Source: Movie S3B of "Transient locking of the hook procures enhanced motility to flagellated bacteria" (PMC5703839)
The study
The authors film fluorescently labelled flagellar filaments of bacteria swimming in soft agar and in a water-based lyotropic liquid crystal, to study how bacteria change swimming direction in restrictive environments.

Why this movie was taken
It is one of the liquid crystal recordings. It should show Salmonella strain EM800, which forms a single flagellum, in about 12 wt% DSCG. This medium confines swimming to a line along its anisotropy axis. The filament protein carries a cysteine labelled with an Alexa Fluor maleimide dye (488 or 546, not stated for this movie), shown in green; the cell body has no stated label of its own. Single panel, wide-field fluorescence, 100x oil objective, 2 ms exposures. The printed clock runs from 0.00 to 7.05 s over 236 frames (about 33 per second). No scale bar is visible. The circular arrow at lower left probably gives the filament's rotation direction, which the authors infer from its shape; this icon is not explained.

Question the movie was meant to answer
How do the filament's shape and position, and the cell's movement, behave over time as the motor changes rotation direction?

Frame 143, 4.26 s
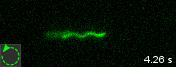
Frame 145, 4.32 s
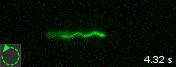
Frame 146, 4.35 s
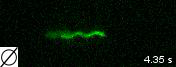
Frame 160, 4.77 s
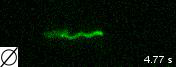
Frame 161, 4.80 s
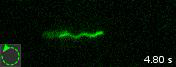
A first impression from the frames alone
The tip seems to retreat along the filament's own helical track, which would suit buckling under forward thrust better than a clockwise switch. Seen: between 4.41 and 4.62 s the free end moves toward the body by about a third of a wavelength, while the outer crests and troughs occupy nearly the same places. Between 4.47 and 4.65 s they slip back by less than the tip does. A helix pulled in without turning would carry its waves with the tip. Inference: the outer filament partly threads back along its own path, which requires it to turn in the wave-outward, original sense while it moves toward the body. A filament still turning counterclockwise and pushing toward a body that does not yield would do this and fold its flexible base. Re-extension with nearly still waves would need the opposite turn, or elastic unwinding. A twist released by a polymorphic change at the base could also turn the outer part. This competes with the aborted-switch reading in the notes and has different consequences: a mechanical instability instead of a signalling event. Hook buckling under compression is known in other bacteria.

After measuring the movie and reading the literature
A flagellum pulled inward often turns slowly
When this bacterium briefly stops, its corkscrew tail is drawn toward the body and pushed back out, often turning slowly as it goes; in five such events its waves also slipped inward, which suits a tail pulled from its base better than one that pushed itself into a fold.

A Salmonella cell with one flagellum swims along a liquid crystal, stops for about half a second and swims on. The first reader saw the tip retreat while the waves of the outer filament stayed nearly in place, and proposed that the motor had kept turning and buckled the filament. The cause cannot be tested here: nothing marks the filament or reads the motor, and one event of five goes against simple threading.

The observation itself is real. Between frames 148 and 156 the tip moves 7.0 px inward, 0.40 of a wavelength, and the waves 1.2 px. A rigid helix pulled without turning would carry its waves along, so the outer filament turned by about 0.33 turn. The tip stays sharp and bright. However, two thirds of that turn comes at 148-150, before most of the retreat; counted from 150 it is only 0.11 turn.

I measured five events in four movies. Four turned in the running sense: main +0.33, S3A +0.22, S2A +0.50 to +0.59 and the first S3C event about +0.23. The second S3C event turned backward by 0.23 overall, with a clear reverse jump at its start. Its filament is about one wave long, so its phase is less secure. In S4A, where the paper reports no reorientation, the tip does not retreat at the switch.

The buckling inference is not favoured. Over the retreat the waves slip inward in 5 of 5 events, whereas a filament driving itself by rotation should leave its waves still or send them outward (inference from the geometry of a screw). Two folds were held for about ten frames with almost no rotation. When the filament was pushed out again, the turn reversed in 3 of 3 aborted events. These facts suit a filament moved from its base. Some facts lean the other way: rotation restarts briefly before the main retreat, and in S2A the turning while drawn in is as fast as in running.

The paper reports these events as locked-hook reorientations after a clockwise switch (Figs 3, 5 and 6). It says the filament does not rotate while moved. That fits the stop in motor-speed rotation but leaves out the slow turning. I found no report of it in nine searches.

Why it turns is open. Ordinary drag gives 0.11-0.30 turn per pitch, less than most stretches show, so the liquid crystal must hold the filament unusually well or twist must come from the base. The clockwise switch is also inferred; a motor pause with a softened hook is not excluded.

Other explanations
1. Buckling with the motor still turning CCW and pushing (first reader), 0.1. For: turning in the running sense in 4 of 5 events; running-speed turning in S2A 29-32; the restart at main 148-150; Vibrio hook buckling is known. Against: inward wave slip 5 of 5; reversed turn on return 3 of 3; no rotation in 2 of 2 holds; net reverse turn in S3C second event. A jammed CCW motor could explain the holds only.

2. Motor pause, hook softens and folds, no CW switch, 0.2. For: the hook is softer when untwisted (PMC9133114); the outer filament keeps its normal shape in the aborted events. Against: no thrust remains to push the filament 7 px; the reverse turn in S3C second event. Body recoil could not decide (0.75 px with about 1 px error).

3. Release of stored twist in hook or filament base as a contributor, 0.35. For: supplies turning beyond ordinary drag; could give the reverse jump. Against: +0.5 turn in S2A is large for a hook alone (inference); nothing resolved under the body glow.

4. Defocus, tilt or tracking error for the main event, below 0.03. For S3C (about one wave long) phase error is more likely, about 0.2.

5. Recoil of the liquid crystal, below 0.05: would carry waves with the tip.

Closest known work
Nearest: PMC5703839 (source, opened). Same events; says the filament does not rotate during the drag. Left as new: the phase measurement, with inward wave slip in 5 of 5, slow outward-sense turning in 4 of 5 and reversed turning on return in 3 of 3.

PMC7326100 (opened, passages): jammed delta-cheY E. coli reverse with normal filaments and no switch, so a switch is not always needed; swarm, several filaments, no threading measurement in the passages read.

PMC9133114 (opened, passages): the hook stiffens when twisted CCW; cites Vibrio buckling (Son 2013, not opened).

PMC13188907 (opened, passages): P. aeruginosa filaments swing during pauses in agar; no helical phase.

PMC6048115 and PMC12820085: abstracts only (hook bending instability; wrapped filaments in narrow passages).

Kuhn et al. 2017, on escape by wrapping, could not be opened (search 33; a check tried an id from memory), so it is not tested. Nine searches in all; only openly licensed titles and abstracts are covered.

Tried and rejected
Defocus or tilt of the main-movie tip: rejected. Repeated frames: rejected. Window dependence: six windows and five wavelengths agree to about 1 px in most frames, to about 2 px at 151. S2A by single extrema replaced by phase fits, which narrowed an earlier estimate of about 0.8 turn to 0.50-0.59. S3C, first judged too short, was fitted: one event agrees, one disagrees. Body recoil: too small to decide. Ordinary drag alone: too weak for most stretches. S2A, S3A and S3C appear masked around the cell, so tip edges there are less secure (inference).

